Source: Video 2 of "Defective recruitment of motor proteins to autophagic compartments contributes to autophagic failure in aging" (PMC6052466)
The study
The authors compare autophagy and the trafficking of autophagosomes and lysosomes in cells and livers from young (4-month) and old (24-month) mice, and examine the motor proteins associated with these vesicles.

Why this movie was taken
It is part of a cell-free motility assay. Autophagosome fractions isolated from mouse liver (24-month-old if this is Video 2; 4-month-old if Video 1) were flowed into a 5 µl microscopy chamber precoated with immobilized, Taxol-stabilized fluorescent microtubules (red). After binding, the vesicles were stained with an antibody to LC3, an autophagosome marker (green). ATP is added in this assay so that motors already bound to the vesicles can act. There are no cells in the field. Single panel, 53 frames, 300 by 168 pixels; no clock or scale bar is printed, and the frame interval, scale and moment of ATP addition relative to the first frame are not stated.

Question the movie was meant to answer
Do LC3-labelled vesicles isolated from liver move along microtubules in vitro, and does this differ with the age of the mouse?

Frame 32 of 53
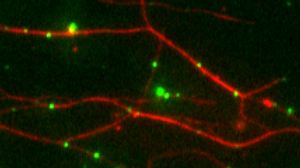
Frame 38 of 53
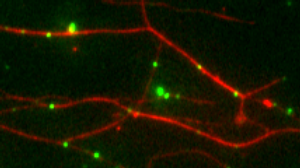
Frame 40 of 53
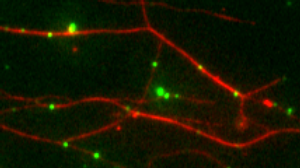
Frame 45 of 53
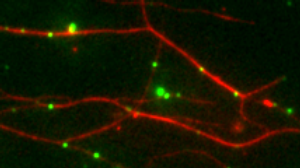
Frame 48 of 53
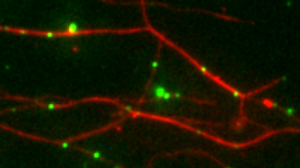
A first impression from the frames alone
Two regimes in one vesicle: an out-and-back excursion, then almost one-way progress. Seen: the vesicle advances to about frame 21, falls back by frames 26-27, then gains ground toward the junction in small steps to the end with only minor slips. It finishes about a quarter of the way there. The vesicle at the junction and the bulge on the same bundle stay put, so the track is not sliding. Inference: pooling the whole movie averages a diffusive-looking first half with a directed-looking second half, which could hide a switch such as a motor engaging or an opposing tether releasing. The split was chosen after seeing the data, and a random walk can also produce such a stretch.

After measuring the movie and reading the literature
Vesicle slips back once, then creeps on
One purified autophagosome on a microtubule bundle went forward, slipped back and went forward again, but a single 53-frame track is too short to tell whether it changed its way of moving.

The two tests that would decide the question, a no-ATP movie and polarity-marked tracks, do not exist for this paper, and one 53-frame track has little power to find a switch. A real switch of the measured size would be caught by my corrected scans of mean step or exponent in only 17-20% of simulations. The verdict on the meaning is therefore 'cannot tell'.

The observation itself is right, for one vesicle. It advances from 54.5 to 63.2 px by frame 21, drops to 57.4 px by frame 25, and from frame 27 gains 11.6 px with small slips, ending 27% of the way to the junction. Immobile spots wander about 0.1 px, the bulge stays put and no frames repeat.

Against a switch, the forward rate is the same in both legs, 0.438 and 0.447 px per frame. The first half looks undirected mainly because of two large backward steps in frames 23-25. Correcting for choosing the split, neither the mean step (p about 0.88) nor the exponent (p about 0.3) changes, and constant drift reproduces the late exponent of 1.51. In favour of a switch, later steps are smaller: BIC prefers a change in step size at frame 28 by 4.7 over constant drift, with corrected p from 0.006 to 0.46 depending on the test. Late progress is probably directed (sign-flip p=0.002 uncorrected; about 0.03 after a window scan against zero drift, but 0.17-0.29 against drift or heavy-tailed steps). A sticking point or tether is also open, since the recoil ends where the vesicle had rested earlier (P=0.004, noticed afterwards).

The early frames carry a second event. A red feature runs down the same bundle and reaches the vesicle as it jumps 3.7 px; the vesicle sits 1.6 px off line until a red spot appears ahead at 70 px. Focus changed then too, and equally large moves occur later without the particle, so a collision is only a lead.

By one rule, a directed second half occurs in 1 of 23 spots here and 0 of 49 in the 4-month movie. Figure 4c marks this vesicle as moving at 0, 75 and 135 s, which skips the reversal, and Figure 4d counts only the percentage moving. Switching among stationary, diffusive and processive periods is established for isolated phagosomes (PMC11130734), and reversals for reconstituted vesicles (PMC10662051). What is left as new is one reversal in one liver vesicle.

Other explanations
(1) True switch to directed motion, about 20%. For: exponent contrast, smaller late steps, BIC gain of 4.7 for a step-size change. Against: equal legs of 0.44 px/frame; corrected mean, exponent and rank scans all null, though weak.
(2) Elastic tether or docking site near 57.5 px, about 20%. For: frames 6-14, 17, 25 and 27 all lie at 57.0-58.1 px, and the recoil stops within 0.35 px of the earlier resting level; resampled steps do this with P=0.004. Against: noticed afterwards, and that P partly reflects the rarity of any slip so large; no tether seen.
(3) Zero-drift walk, about 10%. For: whole-movie exponent 1.11; BIC equal to drift. Against: second-half sign-flip p=0.002 and window scan p about 0.03.
(4) Disturbance by a red particle, for frames 4-13 only, about 40%; it does not compete with the above for frames 21-53. For: a red feature runs from 33.5 to 59.5 px in frames 1-11 (4-8 sd); the vesicle moves +3.7 px in frames 4-6, sits about 1.6 px off line in frames 6-12 and returns at 13, as a new red spot at 70 px appears. Against: focus changed at frames 5-6; moves as large recur without the particle (+3.9 px at frames 19-21, -5.4 at 23-25); 1 event.
(5) Stage drift, sliding track or repeated frames, under 3%. Unlisted causes take the rest.

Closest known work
Nearest: PMC11130734 (opened): isolated early phagosomes on polarity-marked microtubules in vitro at 1 mM MgATP, trajectories split by change-point analysis into stationary, diffusive and processive periods (processive runs alpha 1.6), with reversals. Same: purified organelle with its own motors, mixed modes on one track. Differs: phagosomes, TIRF, many tracks, known polarity.
PMC10662051 (opened): vesicles with purified dynein-dynactin-BICD2 and KIF16B show runs, pauses (slow or diffusive) and reversals. Differs: artificial vesicles, far faster.
PMC6052466 (source, opened): same vesicle, marked only as moving.
Left as new: one such reversal in a liver LC3 vesicle, skipped by the figure's snapshots.

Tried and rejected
Rejected: stage drift, sliding bundle and duplicate frames; a bundle segment travelling with the vesicle in frames 21-53.
Not detected but not excluded, because power was 17-62% for the measured effect: change in mean step (p about 0.88), in MSD exponent (p about 0.3) and in rank of step size (p=0.46).
Withdrawn after rechecking: my first verdict that the switch is unsupported and a single drift about 70% likely. BIC favours a step-size change, and whole-movie drift does not beat no drift.
Could not be run: no-ATP control, polarity-marked tracks, more vesicles on this bundle.

